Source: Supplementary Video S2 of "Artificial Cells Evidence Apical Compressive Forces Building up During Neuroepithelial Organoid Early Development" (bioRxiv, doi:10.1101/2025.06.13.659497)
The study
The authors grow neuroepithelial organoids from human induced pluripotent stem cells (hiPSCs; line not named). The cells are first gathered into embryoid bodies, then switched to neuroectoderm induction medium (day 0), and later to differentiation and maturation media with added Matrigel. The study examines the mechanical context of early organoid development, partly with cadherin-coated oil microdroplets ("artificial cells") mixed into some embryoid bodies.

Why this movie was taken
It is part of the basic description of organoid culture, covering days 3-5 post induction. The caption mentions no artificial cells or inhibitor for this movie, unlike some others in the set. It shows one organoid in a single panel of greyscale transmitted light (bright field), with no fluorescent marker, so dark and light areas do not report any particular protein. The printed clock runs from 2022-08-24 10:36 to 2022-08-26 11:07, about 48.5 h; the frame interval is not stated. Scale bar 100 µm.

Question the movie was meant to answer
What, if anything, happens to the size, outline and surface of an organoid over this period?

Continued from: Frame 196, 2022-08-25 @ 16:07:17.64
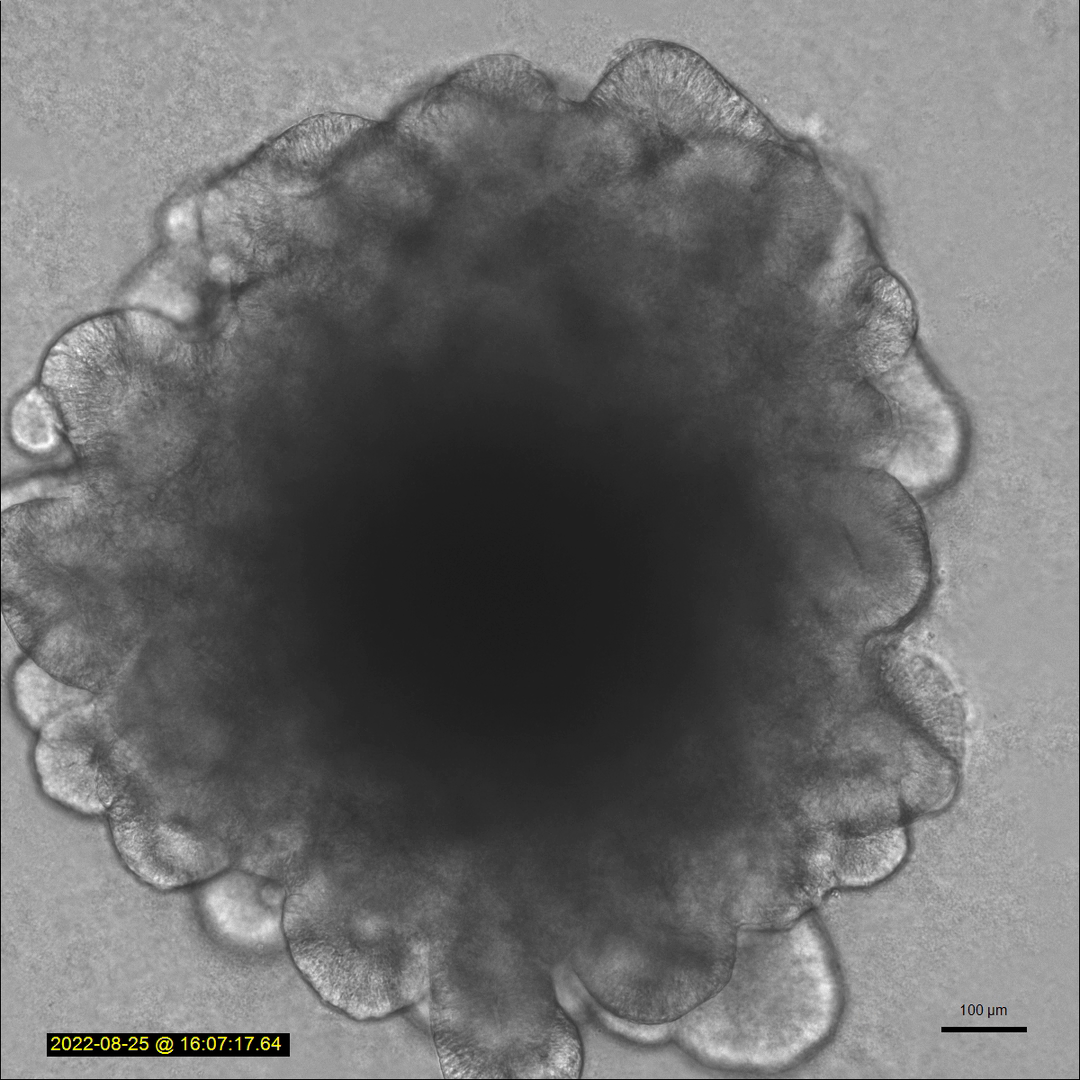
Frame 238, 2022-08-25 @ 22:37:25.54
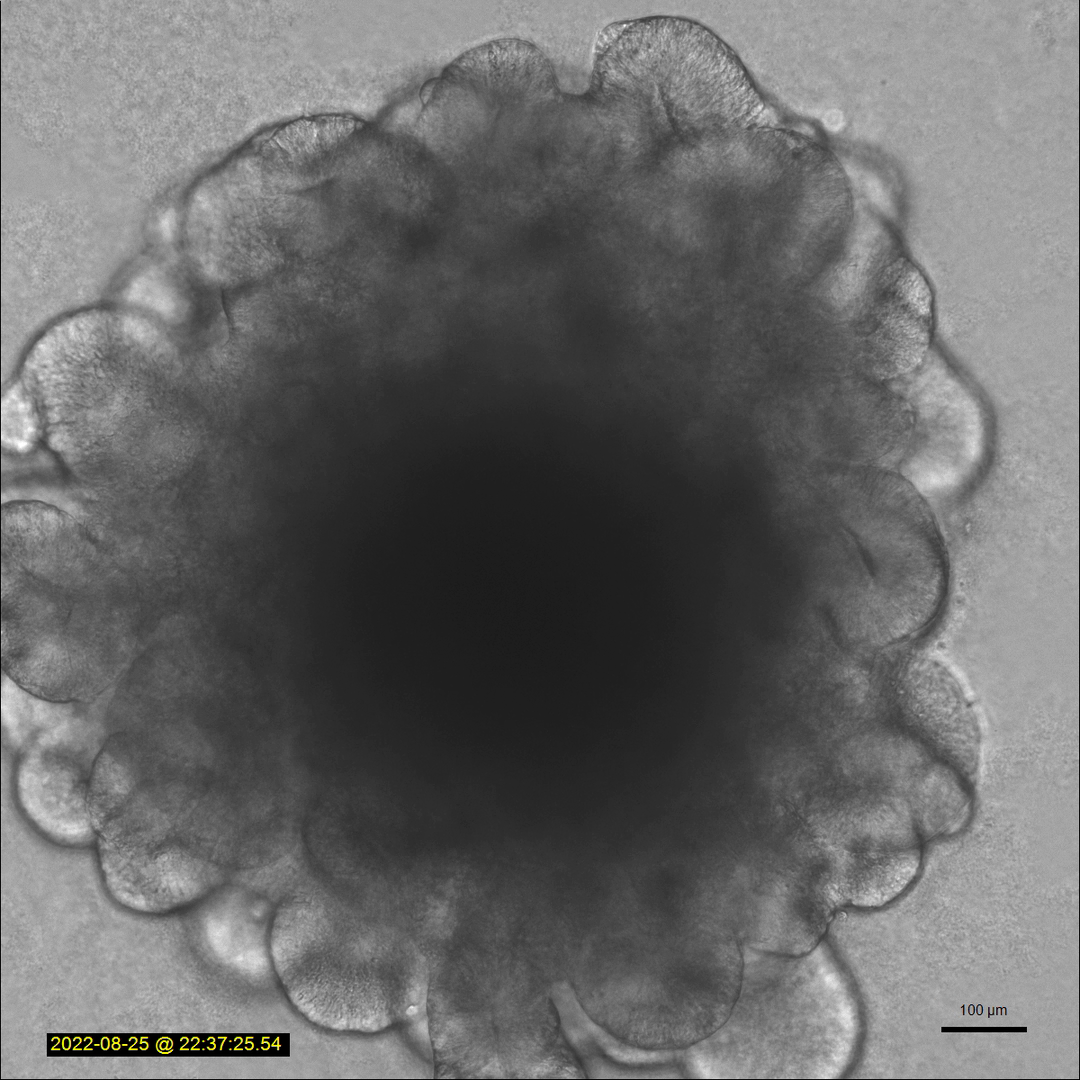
The organoid keeps growing, and its buds are now rounding beyond their bases and covering their neighbours. Opposing flank lobes separate by about 4-5% in 6.5 h, close to the last interval. The upper crest advances nearly 30 µm and its cleft only about 10 µm. That lobe now slightly overhangs a flat-floored cleft, so tissue spreads sideways above a lagging base, as expected if growth outpaces the space available.

On the lower flank, curved borders of broad lobes gradually become visible over the organoid's face. Budding therefore probably extends around the body, though focus helps reveal it. One broad lobe increasingly overlaps the bud beside it.

The flank lobe's slit becomes distinct and longer, about 70-85 µm, while staying narrow. The upper lobe's slit also returns sharply, about 75 µm long and pointing at the crest, with its near end roughly 80 µm beneath the surface. If these are rosette-like lumens, they are extending as thin clefts between two walls of tall cells rather than ballooning with fluid, though tilt could expose more of their length.

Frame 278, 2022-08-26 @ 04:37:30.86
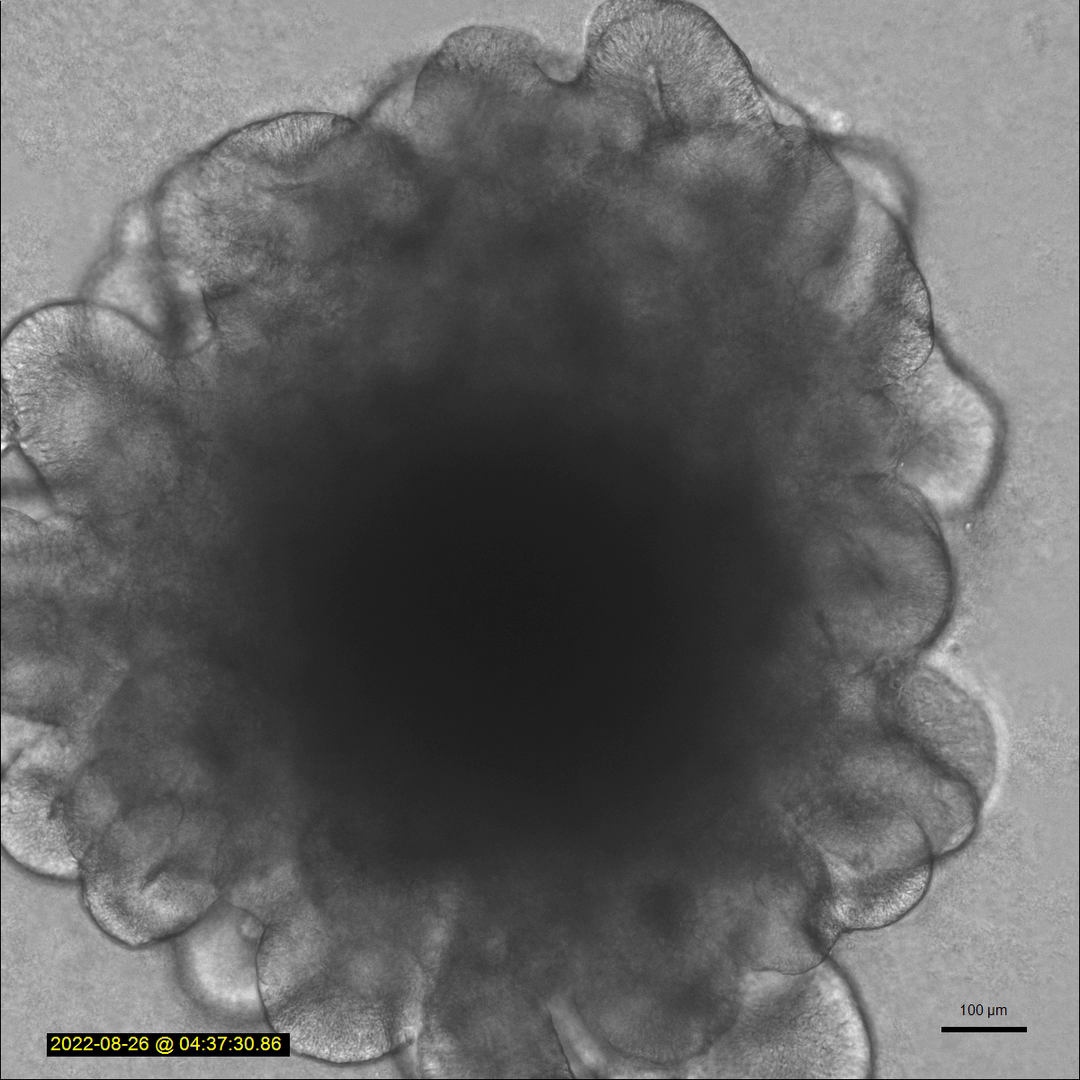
The organoid keeps enlarging and crowding its buds together, but no new large folds form. Opposing flank lobes separate by about 3-4% in six hours, slightly slower than before, with part of the margin out of view. On the lower flank, buds press farther outward and overlap, consistent with continued epithelial growth on a crowded surface.

The upper cleft advances about 15 µm, roughly matching the smaller crest beside it; the larger crest gains at least 20 µm before leaving the field. The base is therefore not rigidly fixed, and the lag I described is less uniform here.

A curved slit gradually becomes distinct about 75 µm beneath the surface of a lower-flank bud, where radial texture converges. A dark spot has marked the same place in that bud since about 03:07 the previous day, so focus or orientation has probably exposed more of an existing, perhaps rosette-like, lumen. The upper lobe's slit stays narrow, while the flank lobe's blurs into two faint parallel lines, so neither shows inflation. The outgrowth below the flank lobe extends about 20 µm. It is now out of focus behind a bright halo, so its weak striations do not contradict the epithelial order seen there earlier.

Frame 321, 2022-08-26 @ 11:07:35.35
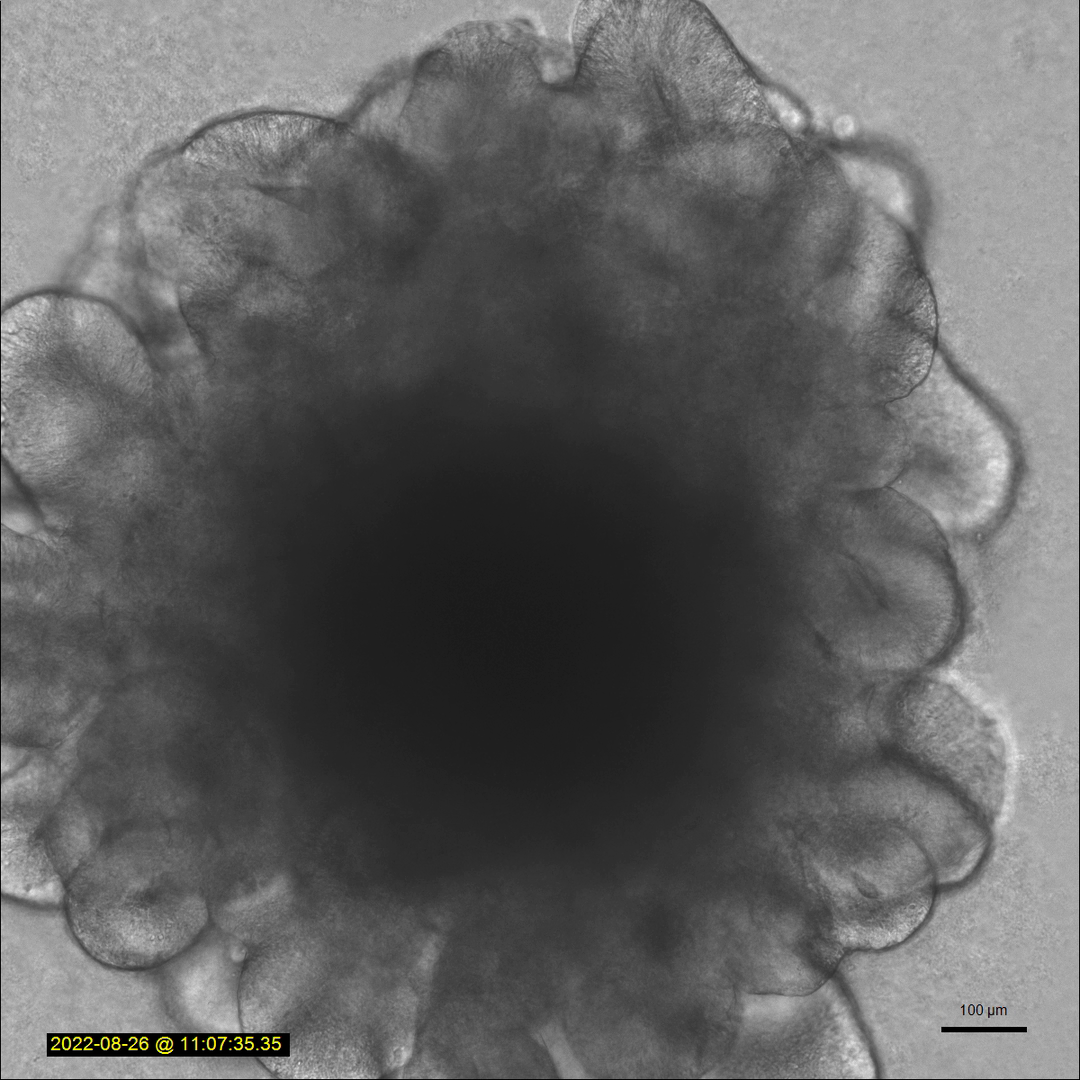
The organoid is still growing, but now mostly by rounding and crowding the buds it already has. Tissue still in view spreads by about 3% in 6.5 h, or roughly 0.45% per hour against about 0.8% on the first evening, so expansion has slowed gradually without stopping.

A lower-flank bud moves outward about 25-30 µm and gradually shows a nearly complete circular border, about 165 µm across. Its neck has probably narrowed, although tilt could contribute. At the top, the cleft floor stays almost still while the larger lobe leans across it, narrowing the gap and restoring the lag that looked uneven last time.

The flank lobe's slit sharpens again, now about 90-110 µm long but still narrow, about twice its length a day earlier. The lower bud's slit shrinks to a dark spot as focus or orientation shifts, while a faint dark line in the upper-left lobe sharpens into a wedge. These fit several rosette-like units whose lumens, if that is what they are, lengthen without inflating.

Over two days, a 0.9 mm scalloped ball has become a larger, multi-budded body. Proliferation with lagging clefts is the likeliest explanation, but markers would be needed to establish polarity or contractility.

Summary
The organoid behaves like a growing sheet of epithelium wrapped around a dense core. On 24 August at 10:36 it is about 0.9 mm across, with a shallowly scalloped rim of tall, tightly packed cells. By 14:36 it is roughly 4-5% wider, and its surface keeps that order. By 25 August at 09:37 it measures about 1.1 by 1.2 mm and carries rounded buds around its margin. Even growth would roughly double its volume in 23 h, which is plausible for proliferation, although the clefts make that an overestimate. By 22:37 the buds overhang their bases and overlap. The cleft at the top deepens from about 20 µm to 60 and then 95 µm between 14:36, 09:37 and 22:37, while its floor moves outward. The crests therefore outpace the clefts, which do not invaginate. By 26 August at 11:07 the organoid exceeds the field, and existing buds are mainly rounding and crowding. Tissue still in view shows expansion slowing, from about 0.8% to 0.45% per hour. Growth with lagging clefts is my interpretation; division and tension were not visible.

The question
The organoid enlarges, its outline changes from shallow scallops to deep lobes, and its surface becomes covered by rounded, overlapping buds. The movie answers this clearly for outline and surface: compare 24 August 10:36 with 25 August 09:37 and 22:37. It answers size partly. Diameter rises by about 25% in the first 23 h, but lobes then leave the field, so the final size is not directly measurable; following the tissue that stays in view suggests about 1.4-fold linear growth over the whole movie. Focus and turning also affect individual lobes. The movie does not establish the cause, because proliferation, flattening, contractility and anchorage cannot be separated without markers or perturbation. In the paper's day 2-3 movie, another organoid widens by a similar 28% or so in 23 h yet keeps a nearly round outline with shallow bumps, so enlargement alone may not be enough for deep budding. Stage and batch differ, so this is only a hint. In other neural organoids, Matrigel promotes budding and faster growth (PMC10646563), but when it was added here is not stated. One organoid cannot show how typical this is.

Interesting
1. Several buds contain narrow slits where the striations converge. The flank slit stays narrow while lengthening from about 45 µm at 25 August 09:37 to 90-110 µm at the end. They may be rosette-like apical lumens, implying basal-out buds; elongated, non-spherical lumens are known from Matrigel-grown brain organoids (PMC12390842). I am moderately confident in the lumens, less so in the exact lengths because tilt and focus matter. ZO-1, aPKC and laminin staining, or live ZO-1 imaging, would test this.

2. The clefts move outward more slowly than the crests. Their cells may divide less, contract more or be anchored to the core or matrix. The lag at the top cleft is fairly certain, its cause is not. EdU and phospho-myosin mapping, cleft laser ablation and myosin inhibition could separate these causes.

3. The outgrowth on the flank below the slit-bearing lobe looks granular on the first evening, shows clear striations in sharp focus around 25 August 12:37, and then drifts out of focus. It may be a patch that became epithelial later than its neighbours, or one that was ordered throughout and seen obliquely at first. My confidence is low. SOX2, PAX6, E- and N-cadherin staining with confocal sections, or live imaging through depth, would distinguish these.

